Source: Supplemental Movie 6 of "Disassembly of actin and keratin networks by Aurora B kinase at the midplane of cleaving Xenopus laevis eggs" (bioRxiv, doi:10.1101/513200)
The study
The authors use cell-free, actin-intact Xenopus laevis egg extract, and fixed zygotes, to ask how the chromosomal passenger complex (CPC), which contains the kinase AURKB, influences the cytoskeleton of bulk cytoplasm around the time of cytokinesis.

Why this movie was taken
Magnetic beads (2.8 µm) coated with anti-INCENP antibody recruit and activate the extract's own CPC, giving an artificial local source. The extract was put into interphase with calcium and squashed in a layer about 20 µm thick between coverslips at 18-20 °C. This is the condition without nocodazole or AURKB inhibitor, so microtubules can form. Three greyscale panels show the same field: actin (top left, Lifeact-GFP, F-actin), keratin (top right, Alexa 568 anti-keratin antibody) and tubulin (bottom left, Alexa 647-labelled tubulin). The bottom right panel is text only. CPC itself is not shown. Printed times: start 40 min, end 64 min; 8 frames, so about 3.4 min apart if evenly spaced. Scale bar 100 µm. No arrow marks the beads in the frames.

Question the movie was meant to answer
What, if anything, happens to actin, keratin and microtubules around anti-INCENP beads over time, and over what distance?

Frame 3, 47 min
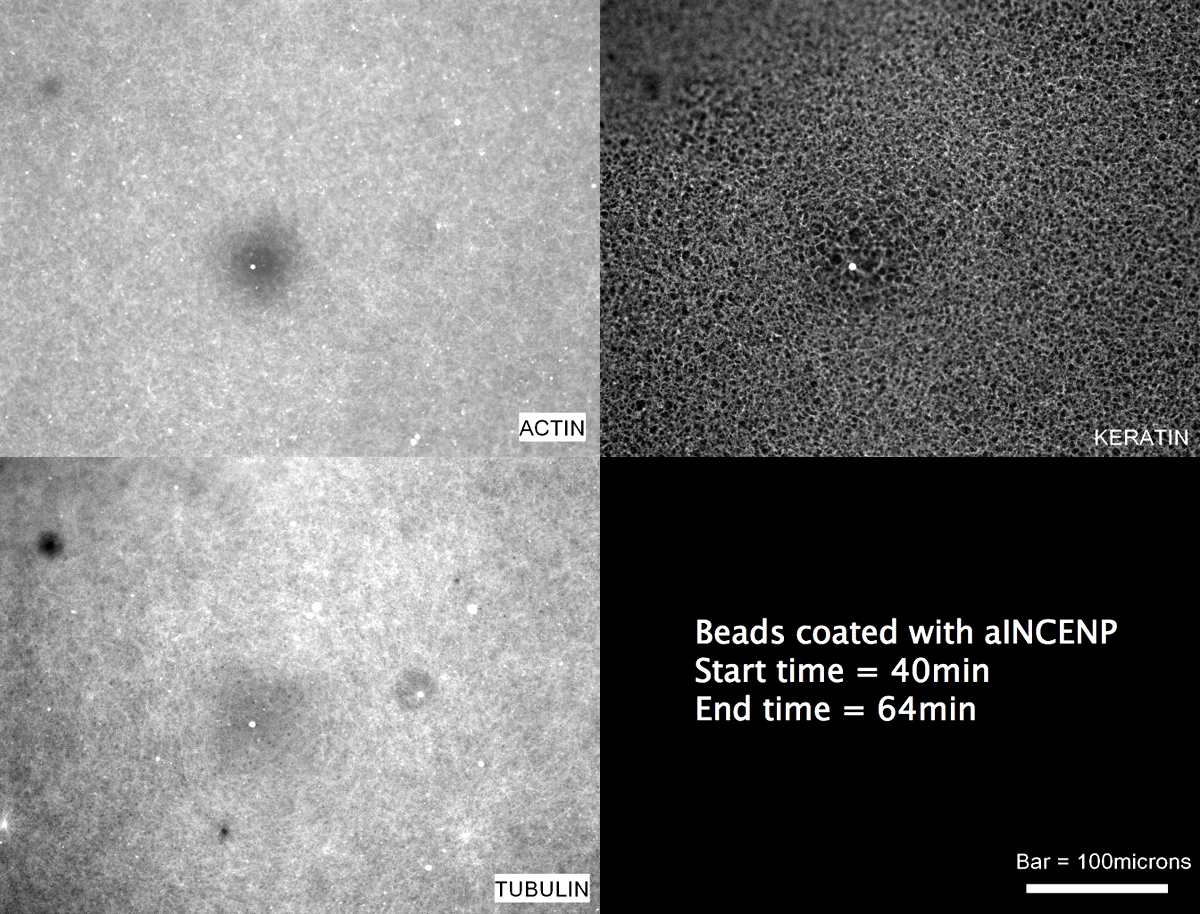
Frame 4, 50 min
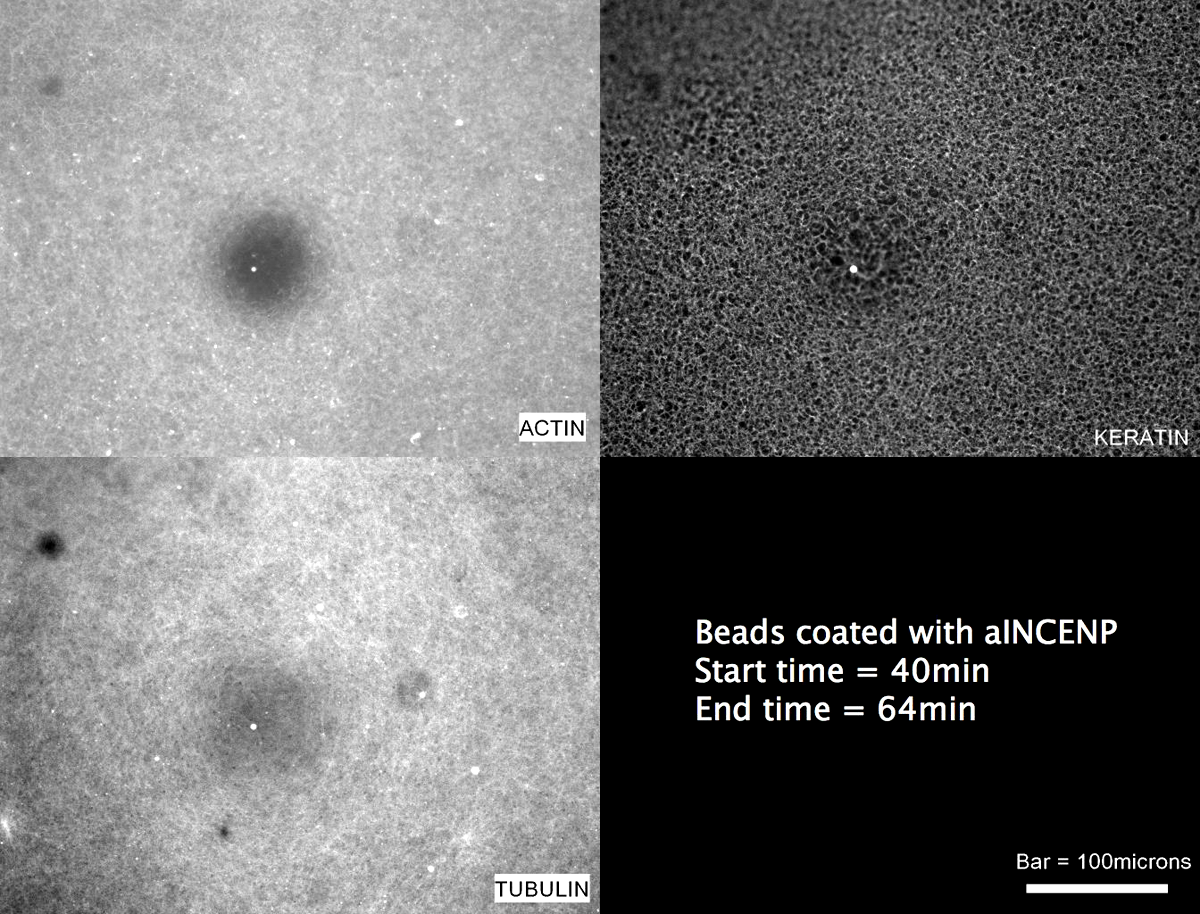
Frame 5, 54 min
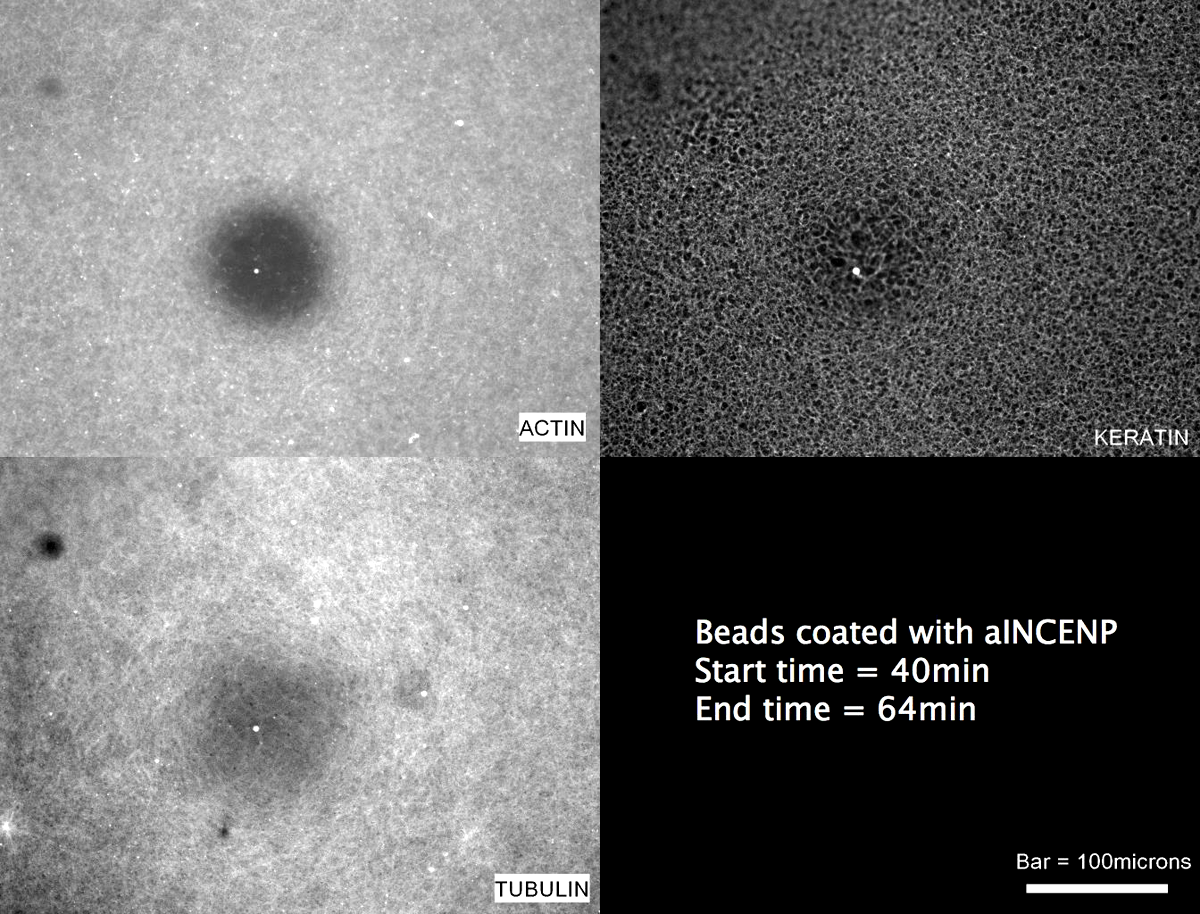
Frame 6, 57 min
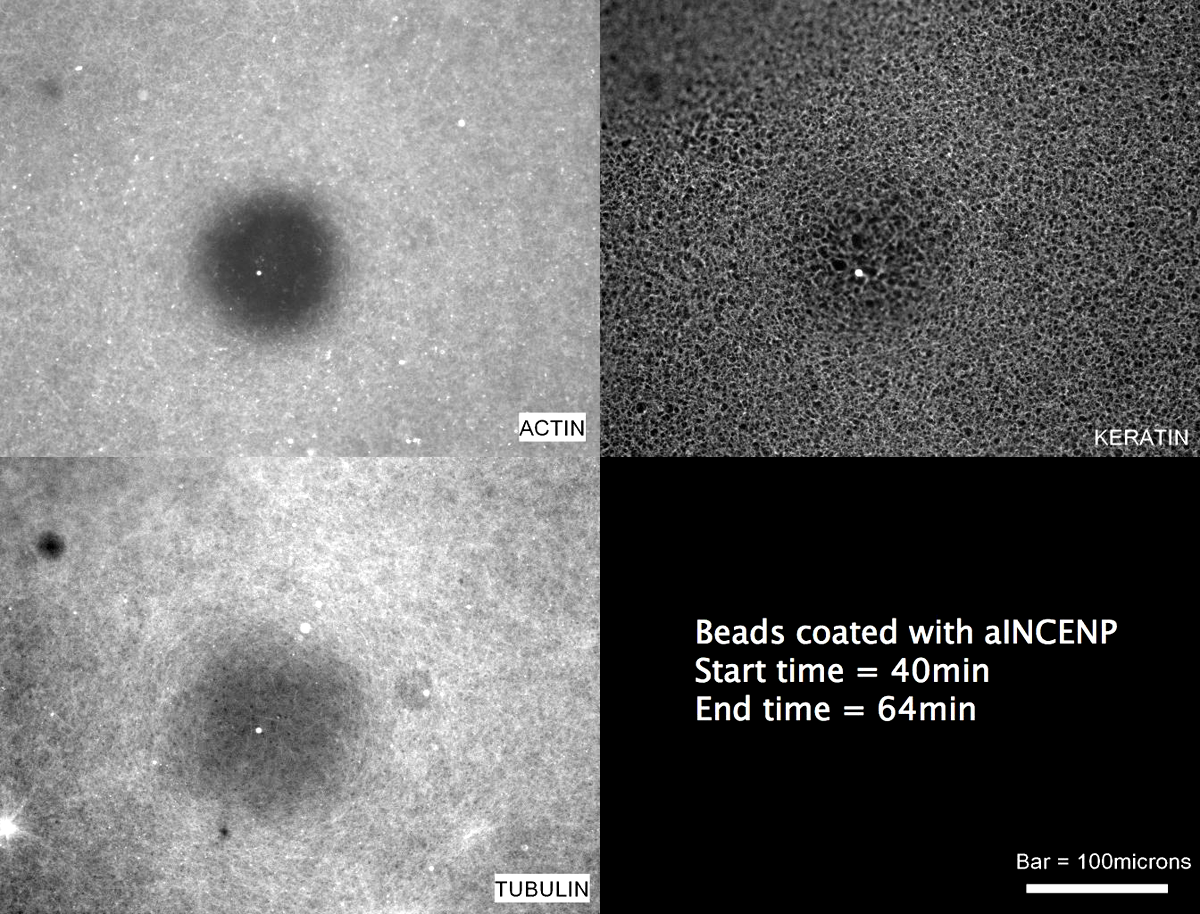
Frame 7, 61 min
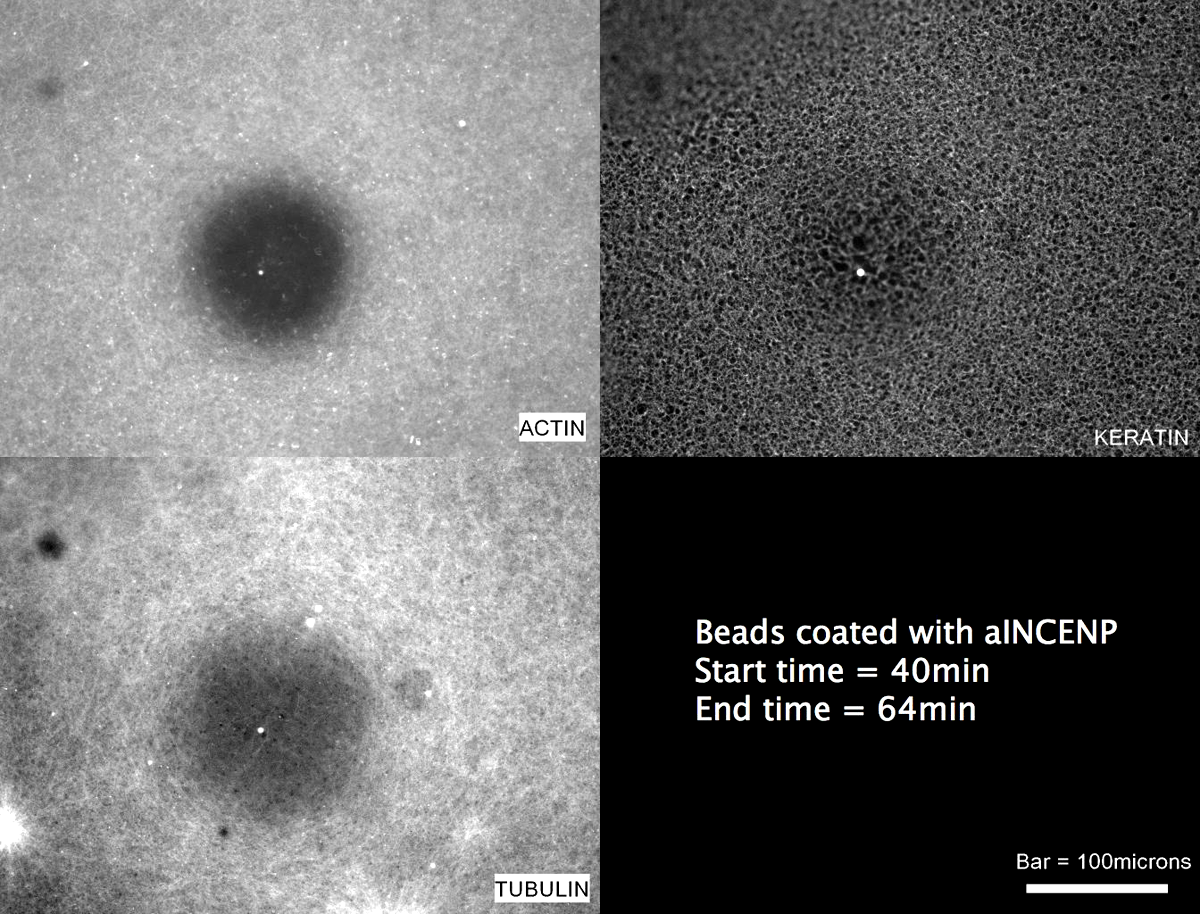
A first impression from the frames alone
One small bead clears actin some 20 bead diameters away, with a law of spread that remains unsettled. Seen: the clearing grows from about 30 to 60-65 µm in radius in 17 min around one visible bead spot, with no dense rim, and ends with a softer skirt around a dark core. Inference: kinase fixed to the bead cannot touch filaments that far away, so active kinase, a modified actin regulator or a relay must travel. The notes favour slowing, but the recorded radii (about 35, 42, 50, 55-58 and 60-65 µm from 50 min) fit steady growth near 2 µm per minute almost as well as square-root growth. The note's peak of nearly 3 µm per minute at 50 min is not supported by the rounded radii. The late edge broadening is the stronger hint of diffusion or a fading relay.

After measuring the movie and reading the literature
Actin clearing spreads far from one bead
Around one kinase-activating bead in frog egg extract, a hole in the actin network grows to about 65-80 µm in radius within 24 minutes; the source paper already reports this spread and attributes it to active kinase complex spreading on microtubules, which this movie does not show and cannot prove.

Untested first: this movie does not image the chromosomal passenger complex (CPC), shows 1 bead in 8 frames, and has no bead-removal test. It can measure the spread but cannot prove what carries it.

What is seen is firm. Actin disappears around one bead until the hole is about 64 µm in radius at mid-edge and 83 µm at the 90% level. Background falls only 7%, null sites are flat, and there is no dense rim. Only one spot coincides in all three channels at high contrast. Keratin moves outward 3-4 µm while the edge moves about 40 µm, so disassembly is much likelier than retraction.

The law depends on the contour. The outer edge moves nearly steadily at 2.5-3.1 µm/min; the 50% edge slows from 4.1 to 1.8 µm/min. The edge stays 20-26 µm wide, with modest late broadening. Across three contours, a slowing front fits best (rms 1.08). Constant speed (1.78) and threshold diffusion (2.51) fit worse. Against my first reading, a fixed source with diffusion, slow decay and cumulative actin loss fits nearly as well (1.35), so shape alone does not identify the mechanism.

At 40 min there is a faint halo fading by about 40 µm, like the paper's nocodazole halo (half-distance 15 µm, reach 40 µm). The deep hole then takes off at about 44-47 min and becomes off-centre by about 11 µm. Filaments remain inside the tubulin-poor area.

The favoured explanation, at about 70%, rests mainly on the paper: CPC activated at the bead coats spontaneous microtubules, and each part clears actin over tens of micrometres. Halos without microtubules stay roughly constant, big zones need microtubules, 17/17 control beads cleared actin against 0/31 with barasertib, and Fig 4H shows CPC on bundles away from the bead. The reader is right that something must travel. The '20 bead diameters' framing probably misleads, as the bead may not be the only active site.

Movie 1A (1 of 1) shows related clearing around CPC lines; the barasertib movie shows none. There half-clearing reaches 98 µm from the detected line, which speaks against a short gradient, though faint CPC and display clipping weaken that.

The paper states the growth, microtubule need and relay; Figs 1, 4 and 6 were checked. It does not plot the growth curve, and text and legend disagree on radius or diameter. Constant-rate Aurora B spread on chromatin is already reported (PMC4798973). What remains is one zone's speed and edge width, a modest addition.

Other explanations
1. Fixed source at the bead, diffusing signal, cumulative actin loss. For: fits well (rms 1.35); fitted effective D is about 41 µm²/min (0.7 µm²/s) with decay about 0.005 per min. Against: that D is low for a free soluble protein (established knowledge; binding could lower it), and paper halos without microtubules do not keep growing. About 20%.
2. Simple diffusion from the bead with an instant threshold. Against: rms 2.51, predicts edge width 11 to 28 µm against the observed 21 to 26. Under 5%.
3. Self-sustaining constant-speed front. For: outer 90% edge near-linear. Against: constant front AICc 28.4 against 13.8 for slowing. May overlap the best explanation; not settled.
4. Fixed exponential gradient with slow actin loss. Against: rms 3.74. Movie 1A widening around a narrow CPC line keeps slow cumulative loss possible in general.
5. Network tearing or retraction. Against: no rim; keratin moves 3-4 µm against about 40 µm for the edge. Actin itself was not tracked. Under 5%.
6. Bleaching, focus, display. Against: 7% background loss, flat null sites. Under 3%.
7. Hidden beads. Against: 1 coincident spot at z>5; fainter coincidences at z>3-4 lie far from the hole or near its margin, with no hole of their own. Beads out of focus are not excluded. Under 5%. Distributed CPC bundles, as the paper shows, do meet the reader's refutation clause about clusters in the zone.

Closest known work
Nearest: source preprint 10.1101/513200, opened: same movie, spread and proposed mechanism. Left as new: only numbers for speed and edge width of one zone.
PMC4798973, opened at passages: Aurora B activity spreads along chromatin at constant rate, called a trigger wave, in HeLa cells; same kinase and same question of law, different substrate and scale. Here constant speed is not favoured.
PMC7759381, opened at passages: CPC zones disassemble microtubules and F-actin between asters; no bead front in passages read.
PMC13640693, opened at passages: Aurora B clears and fluidises the midplane in cycling extract and embryos; PEG tracer beads, no CPC-bead front in passages read.
PMC12516129 and PMC3912212, abstracts only: acentrosomal asters recruiting cytokinesis signals; microtubules accelerating Aurora B.

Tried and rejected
First-draft argument that a non-scaling edge rules out a fixed point source: withdrawn, since cumulative loss reproduces it. Constant-speed front as the leading reading: withdrawn, a slowing front fits better. Single law by contour: linear wins at 90%, square-root at 50%. Three-parameter fits to 5-6 points cannot be ranked. Sigmoid fits of frames 1-2 unstable. Network retraction: too small. Actin flow in Movie 1A came out near zero, but texture may decorrelate and the only control was one shifted frame, so not relied on. Distances in the barasertib movie use bead and debris spots; the 17-41 µm values on low contrast are not boundary clearing.

